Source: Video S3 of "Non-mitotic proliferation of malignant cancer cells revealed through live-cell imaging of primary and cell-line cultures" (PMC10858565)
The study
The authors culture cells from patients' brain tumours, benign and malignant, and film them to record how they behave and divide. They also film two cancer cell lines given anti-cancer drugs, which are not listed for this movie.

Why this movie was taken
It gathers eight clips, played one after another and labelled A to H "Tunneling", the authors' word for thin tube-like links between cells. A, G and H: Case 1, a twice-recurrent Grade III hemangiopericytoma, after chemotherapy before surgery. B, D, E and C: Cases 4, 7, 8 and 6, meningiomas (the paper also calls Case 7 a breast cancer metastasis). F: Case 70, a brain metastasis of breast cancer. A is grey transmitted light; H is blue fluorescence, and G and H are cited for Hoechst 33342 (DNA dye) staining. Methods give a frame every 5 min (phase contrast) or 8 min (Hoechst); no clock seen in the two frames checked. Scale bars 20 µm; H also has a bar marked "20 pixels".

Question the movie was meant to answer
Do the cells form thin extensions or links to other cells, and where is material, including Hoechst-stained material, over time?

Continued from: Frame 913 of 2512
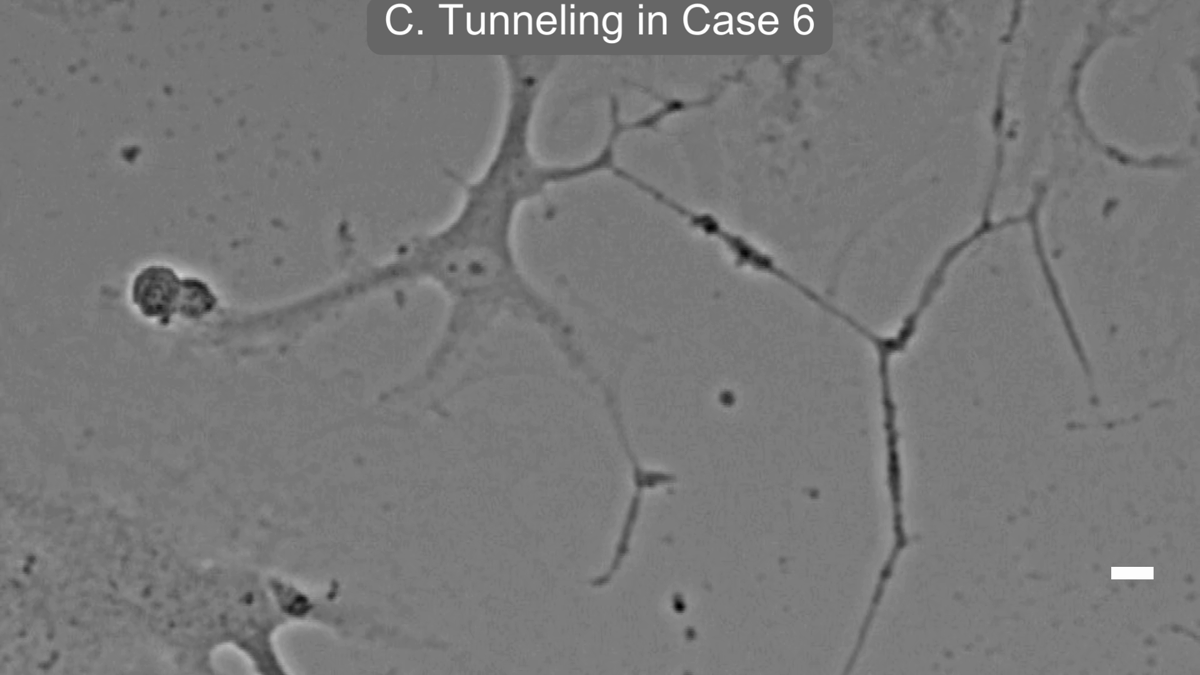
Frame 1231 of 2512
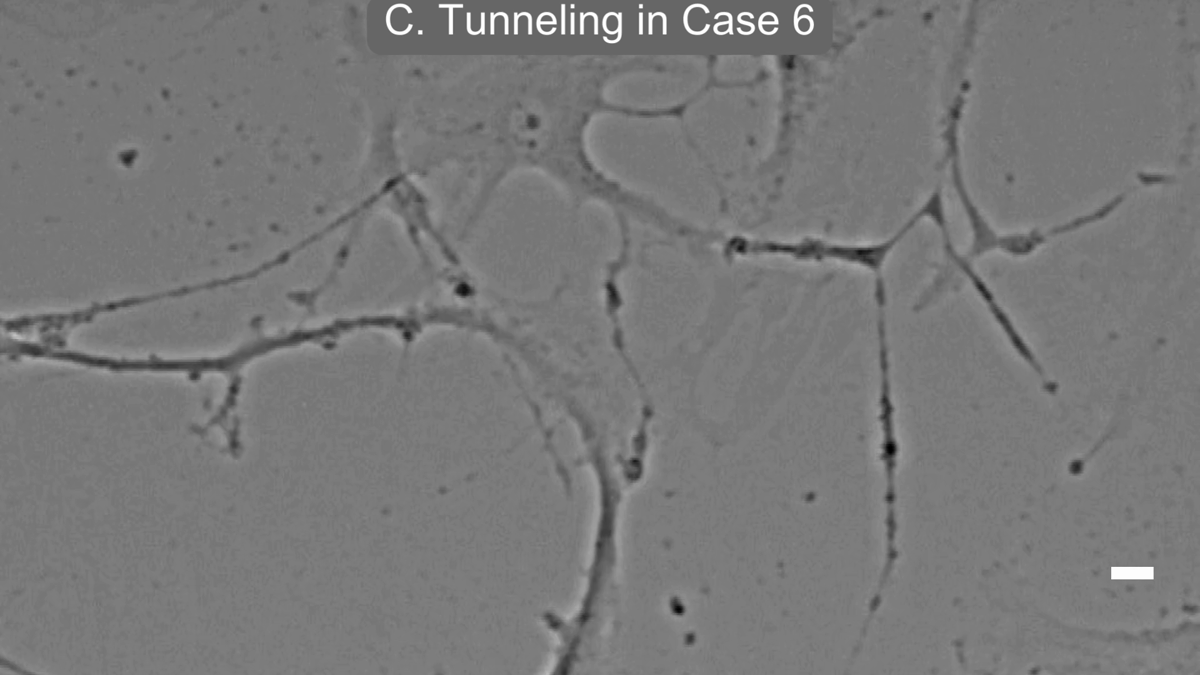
The neighbour's division is completed early: its two round daughters elongate, flatten and spread side by side, which rules out a dying cell breaking up. Thin processes now join or overlap this area, the nearby cable and the central cell.

The lower-left cell crawls beneath or past the central cell, then turns out of view, probably pulling its rear in with actomyosin. Its dark nuclear spot, probably a nucleolus, tracks the body's travel of well over 100 µm. The trailing margin narrows into a thick cable with short side branches, so this long link is a migration tail rather than a tube sent out toward a partner.

The central cell's body also retreats upward, and its lower arm breaks and re-extends, leaving small remnants for a time. In its long arm the dark train now reaches the next fork as a continuous segment, partly because the arm itself shifted. Behind the train the arm thins almost out of sight for a long stretch before a clear join to the cell returns, so contents gathered at the far side of a nearly severed arm. Beyond it, a right-hand neighbour's webbed process meets or crosses the arm, then appears to separate. No delivery into another cell is visible.

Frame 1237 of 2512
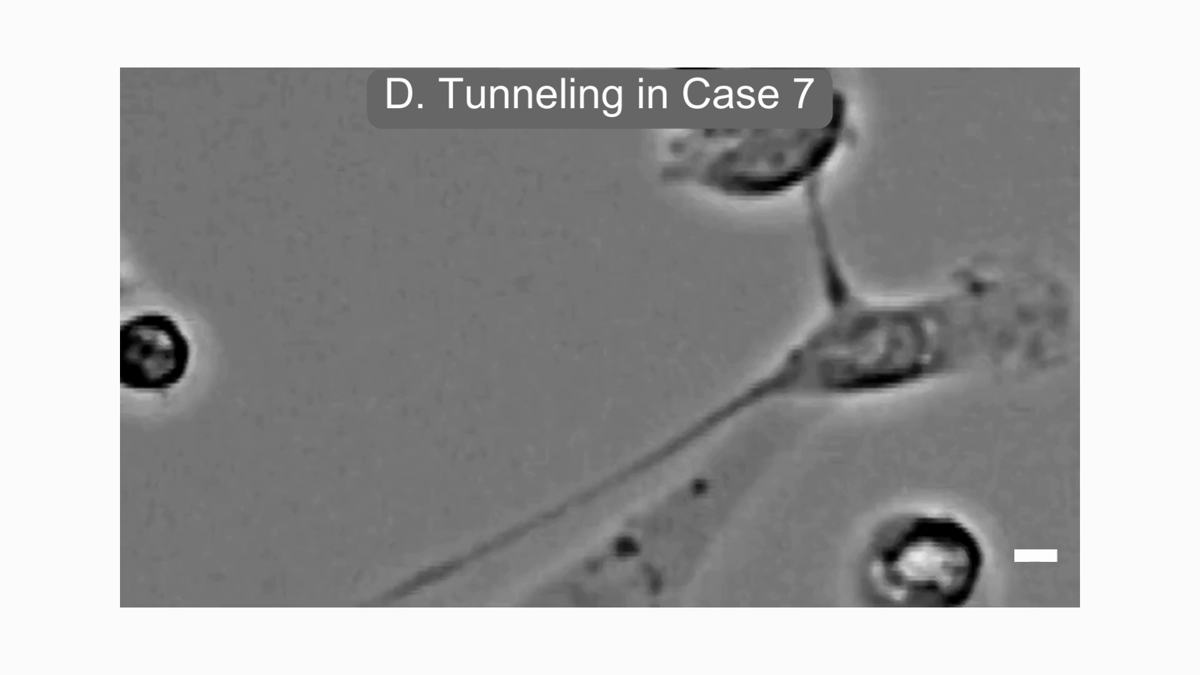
This is a fourth culture, Case 7, which the paper describes as both meningioma and breast cancer metastasis, so cell type is uncertain. The central cell is polarised: a thin, granular sheet spreads to the right, while a smooth, narrow process runs roughly 200 µm the opposite way and out of view. That arrangement suggests a crawling cell with an actin-rich front and a tail under tension, though the process could instead reach toward a partner.

The clearest candidate link is a straight strand, about 50 µm long, joining this cell to the thick, partly rounded cell above. It broadens at the central cell and tapers toward its neighbour, so the central cell may have sent it out. It could also be stretched membrane left as two touching or dividing cells separated. Its straightness suggests tension, but not an open channel.

The flat cell alongside carries dark inclusions, possible tracers. The isolated round cells may be dividing, detaching or dying. No transfer can be judged yet.

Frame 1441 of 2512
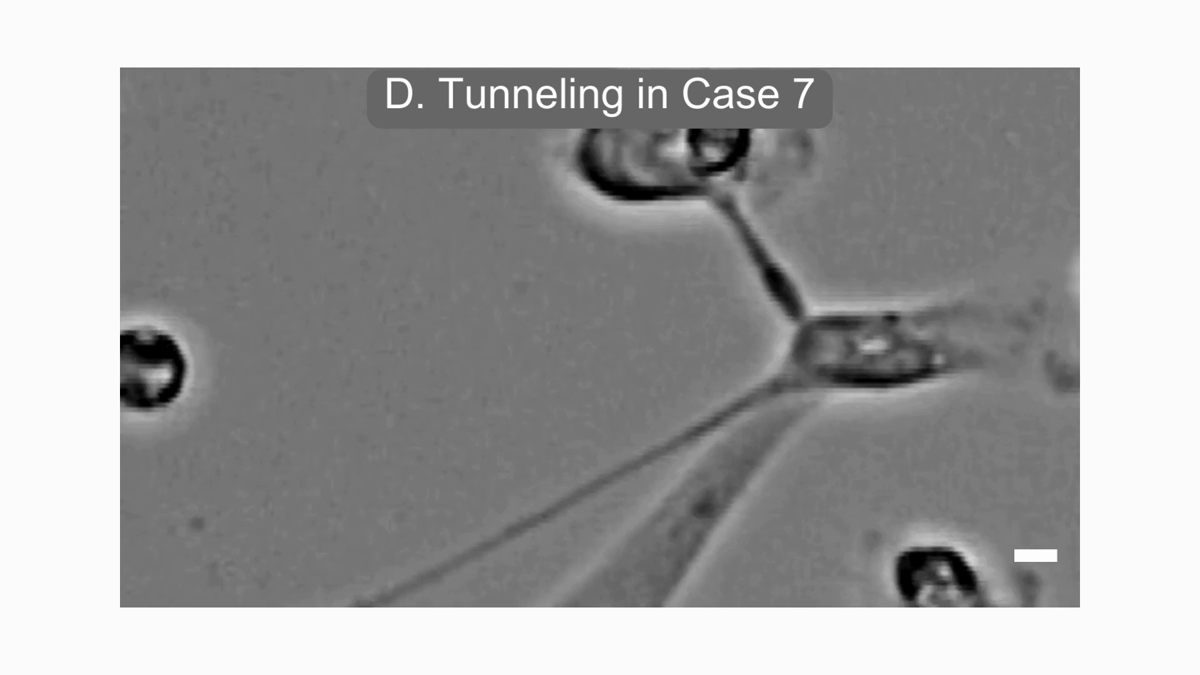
The central cell reverses direction twice while keeping its link to the upper cell. Its body and ruffled sheet first shift right, then a broad sheet spreads left along the long process and the body follows, stretching into a spindle. Finally it shortens and the right-hand sheet re-forms. Protrusion probably switches ends as actin assembly and myosin contraction swap sides. So I was wrong to call the long process simply a tail: it also serves as a track.

The strand stays straight, varying between about 55 and 70 µm as both cells move, so it probably bears tension and is more durable than the earlier exploratory contacts. A dark swelling near its central-cell end lengthens, compacts and lengthens again without travelling to the neighbour. Its size argues against a simple midbody, but cytoplasm or packed organelles are possible; no transfer is visible.

The flat neighbour withdraws its tip, then re-extends to the central cell, while its dark inclusions move away with its body. Late on, a blebbing dark body appears beside the upper cell and compacts into a ring over it; it was not seen arriving along the strand, and could be a dying or engulfed cell. The lower round cell repeatedly looks blebbed, favouring dying.

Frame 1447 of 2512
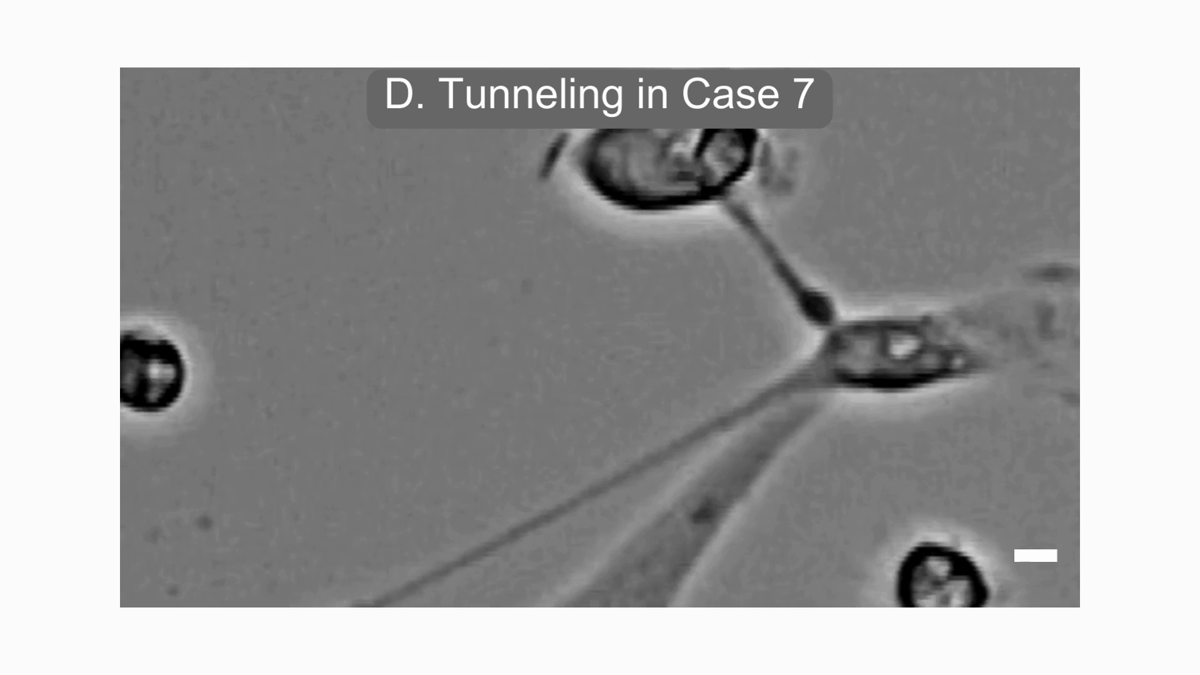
The central cell pulls its body about 15 µm further toward its right-hand sheet, probably by contraction behind that leading edge, and its link to the upper cell follows instead of breaking. The strand swings with it and lengthens slightly, to nearly 80 µm, so it can still extend or stretch while bearing tension. Most of this happens early, after which body and strand hold still.

The dark swelling shortens into a compact bead beside a narrow neck at the central cell. It ends farther from the neighbour and somewhat closer to the central cell, so it is travelling with that cell, not being delivered upward. Cytoplasm or organelles gathering at the neck would fit, as would tension beading the membrane; contrast alone cannot separate these or show an open channel.

The flat neighbour keeps its tip near the central cell, and its dark inclusion hardly moves. The lower round cell now looks smoother, which slightly weakens my reading of it as dying.

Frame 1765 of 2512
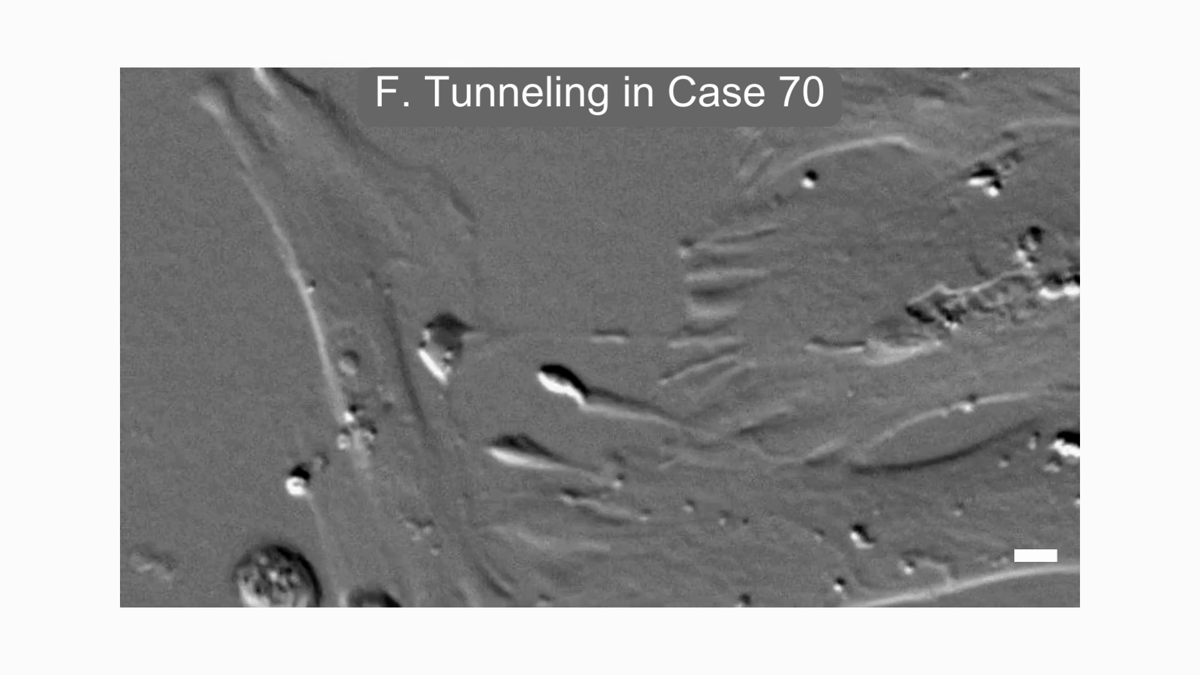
These are two further cultures, and both show links left behind as cells pull apart. In the Case 8 meningioma, the margin around an open oval thins into a straight, beaded strand about 100 µm long, with a dark round body at its far end. Membrane under actomyosin tension between anchored cells would produce this without a tube growing outward. The spindle cell draws its long arm in by roughly 90 µm, mostly later on, while a side branch reaches or overlaps a granular neighbour; the granules do not visibly cross.

In the Case 70 breast cancer metastasis, the broad cells stay joined below but part above. The right-hand cell's edge gains ribs, probably retraction fibres or folds between adhesions. An early rod-shaped end on a thin stalk springs back some 60 µm to this cell's margin and merges with it. Later, ridges crossing the gap draw away from the left-hand cell, and two become club-ended arms up to 70 µm long. These clubs are therefore forming by retraction, probably as distant anchors fail and membrane gathers at the freed ends. A faint strand of about 100 µm, with one thickened stretch, still spans the gap; continuity and transfer remain unproven.

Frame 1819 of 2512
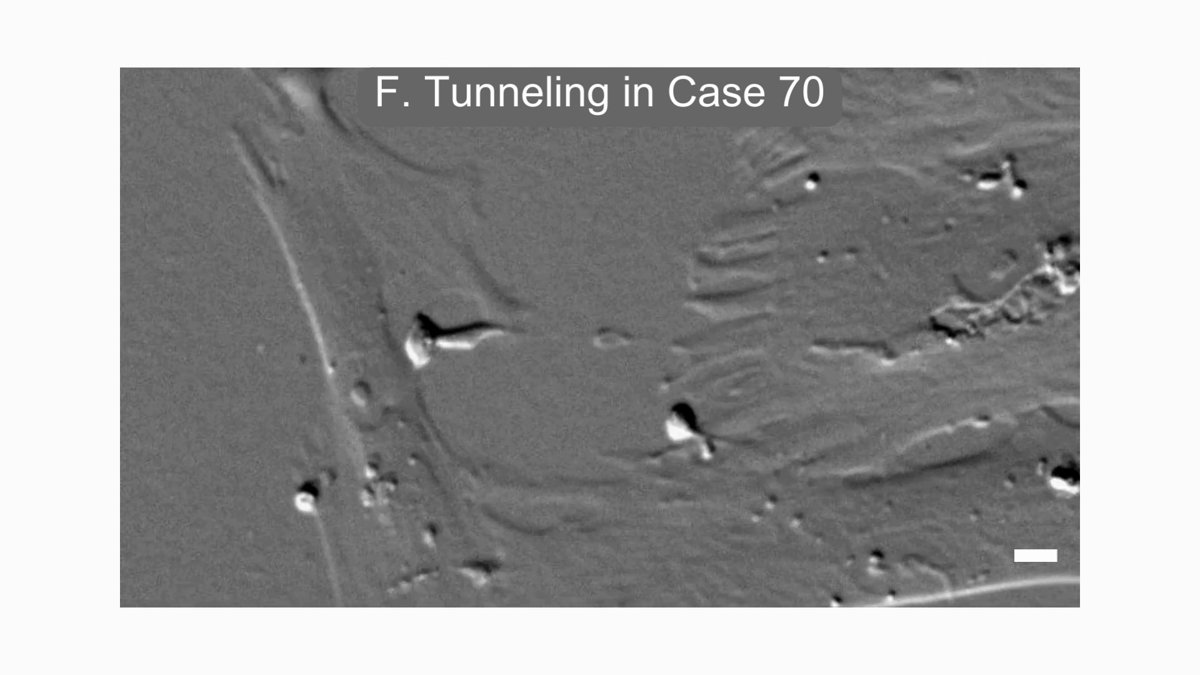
The right-hand cancer cell is taking its arms back, so this part of the gap clears without a link. The lower club compacts into a round body and soon disappears at the joined region. The upper club first shortens its stalk while its end stays almost still, then shifts sharply toward its own cell, ending over 50 µm back as a compact body at the margin. A slow phase followed by a jump suggests an adhered tip failing under actomyosin or membrane tension, supporting retraction over advance.

The faint strand is different: it still appears to span most of the gap. The angular body at the left cell's edge loses its downward tail, then late on sends a thick, tapered spike roughly 40 µm along the strand, while that cell's sheet spreads toward the same place. Cytoplasm or membrane may be flowing into the strand, or the body may be pulled along it. The mid-strand thickening rounds up but hardly travels, so movement onto the bridge is plausible while transfer across remains unseen.

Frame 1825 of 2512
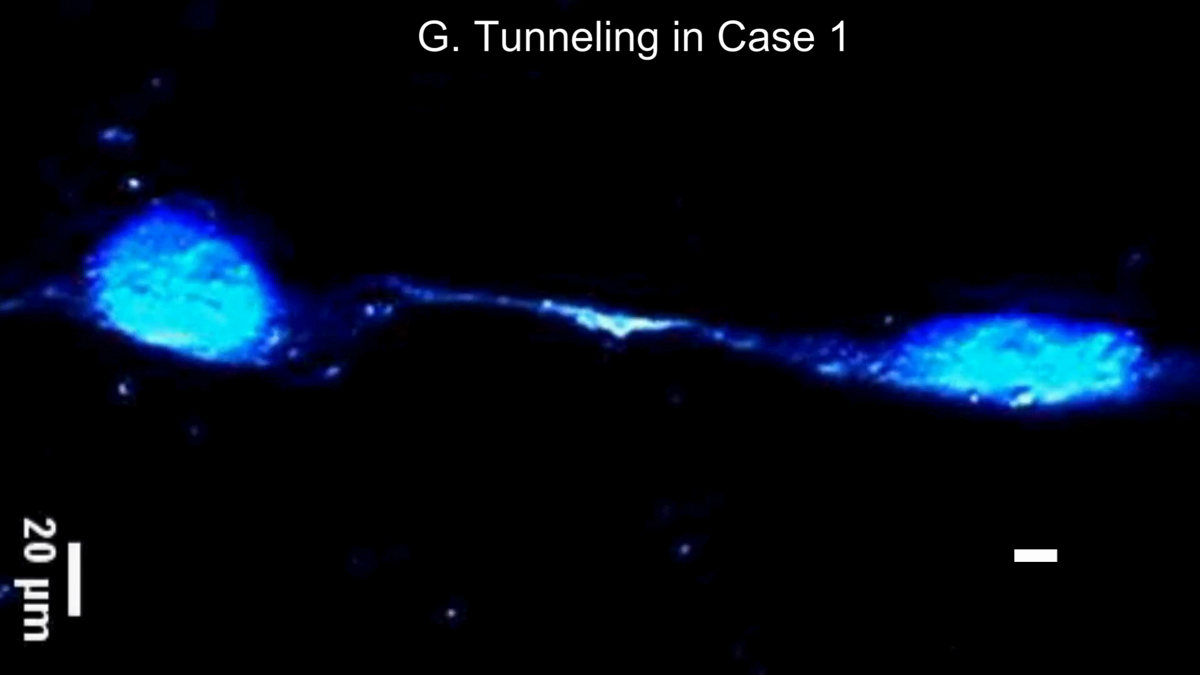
This clip returns to the twice-recurrent hemangiopericytoma, but in a different field, and Hoechst now gives the first marker that can suggest what lies inside a link. Two cells with strongly stained bodies about 45–55 µm long, too large to be nuclei alone, are spanned by a thin process well over 100 µm long. So the signal probably fills much of each cell body and does not map DNA only. The process widens into a granular cone at the right-hand cell, while its join to the left-hand cell is faint and broken into puncta, so continuity is less certain there.

The process carries a bright swelling near its middle, making it the clearest cargo candidate so far. This could be DNA, such as a nuclear fragment or a chromatin bridge left by division, but stained vesicles or autofluorescent lysosomes could look similar. Faint cytoplasmic signal and scattered puncta show that brightness alone does not identify nuclear DNA, and near-saturated signal hides any nuclear outline. Direction of movement and transfer cannot be judged yet.

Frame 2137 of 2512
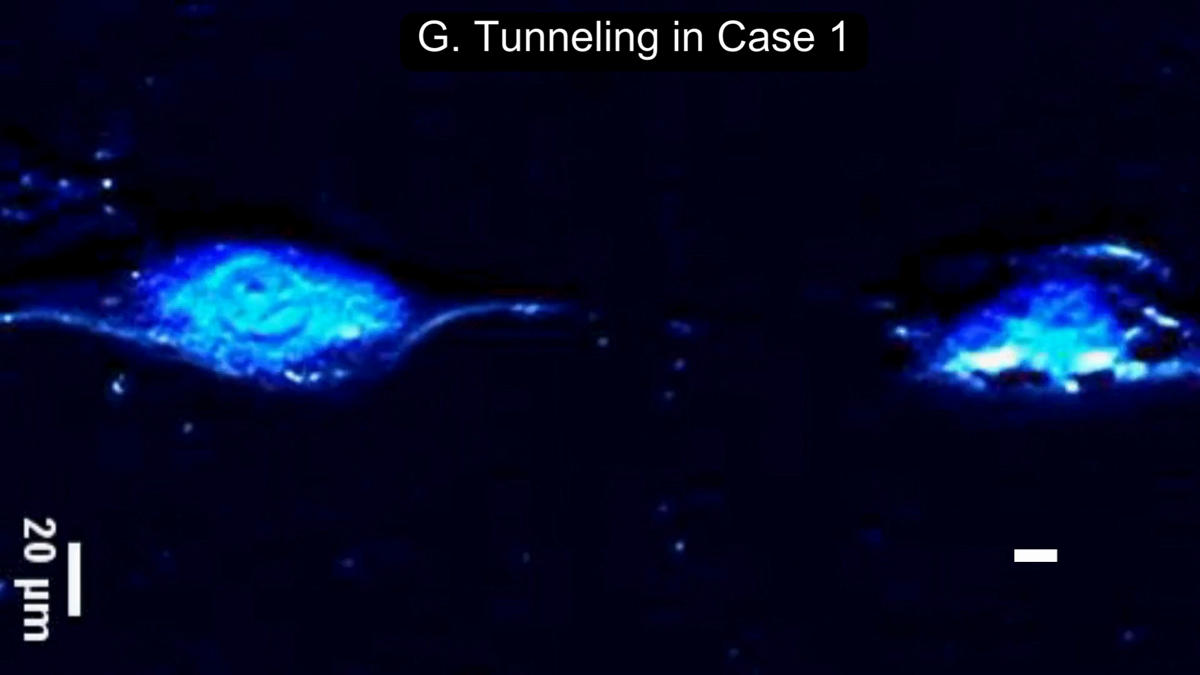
The two hemangiopericytoma cells lose their link as the left-hand cell moves. That cell first draws back by about 10 µm, then draws in a rear bulge, stretches into a spindle and crawls about 35 µm along the link, leaving a thin tail and scattered puncta, as expected when actomyosin pulls in an adherent rear. The link thins early and becomes untraceable near the right-hand cell, whose cone withdraws. The left-hand cell keeps a curved stub of about 50 µm, suggesting breakage or detachment under tension.

The bright swelling quickly disperses into puncta; some lie 10–15 µm farther right, but they fade or stay in the gap. Dispersal favours vesicles or bunched cytoplasm over a compact DNA fragment; no delivery is visible.

The left stained body now contains an oval outline, probably its nucleus, confirming that signal fills the cytoplasm around it. The right-hand cell shrinks by about a third in stained area and becomes angular, with bright patches and dark gaps, perhaps from vacuoles, stress or early death.

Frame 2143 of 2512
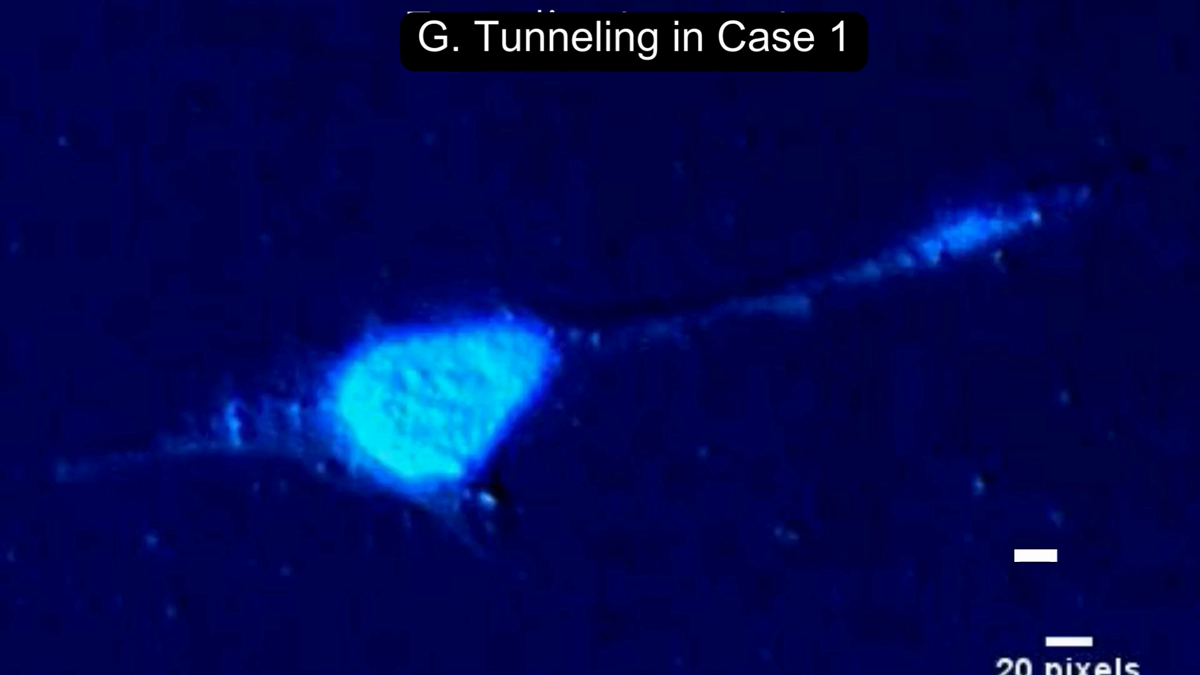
This is another hemangiopericytoma field, evidently the last clip although the old title lingers, so the fate of the separated pair cannot be followed. One cell sends out a process more than twice the length of its body. It ends with no visible partner, so it is an arm or migration tail for now, not a link.

The arm carries a long, stained swelling near its far end and a smaller stained stretch partway along, separated by thinner, fainter segments. Motor-carried vesicles, a bulge of cytoplasm, or an adherent, actin-rich tip could explain this; a DNA fragment is possible, but Hoechst signal in the previous clip also filled cytoplasm. The body likewise shows no clear nuclear outline, and near-saturated signal may hide one. On the opposite side, a broader process bears short cross-ribs, probably ruffles or folds under tension. Direction of travel and transfer cannot yet be judged.

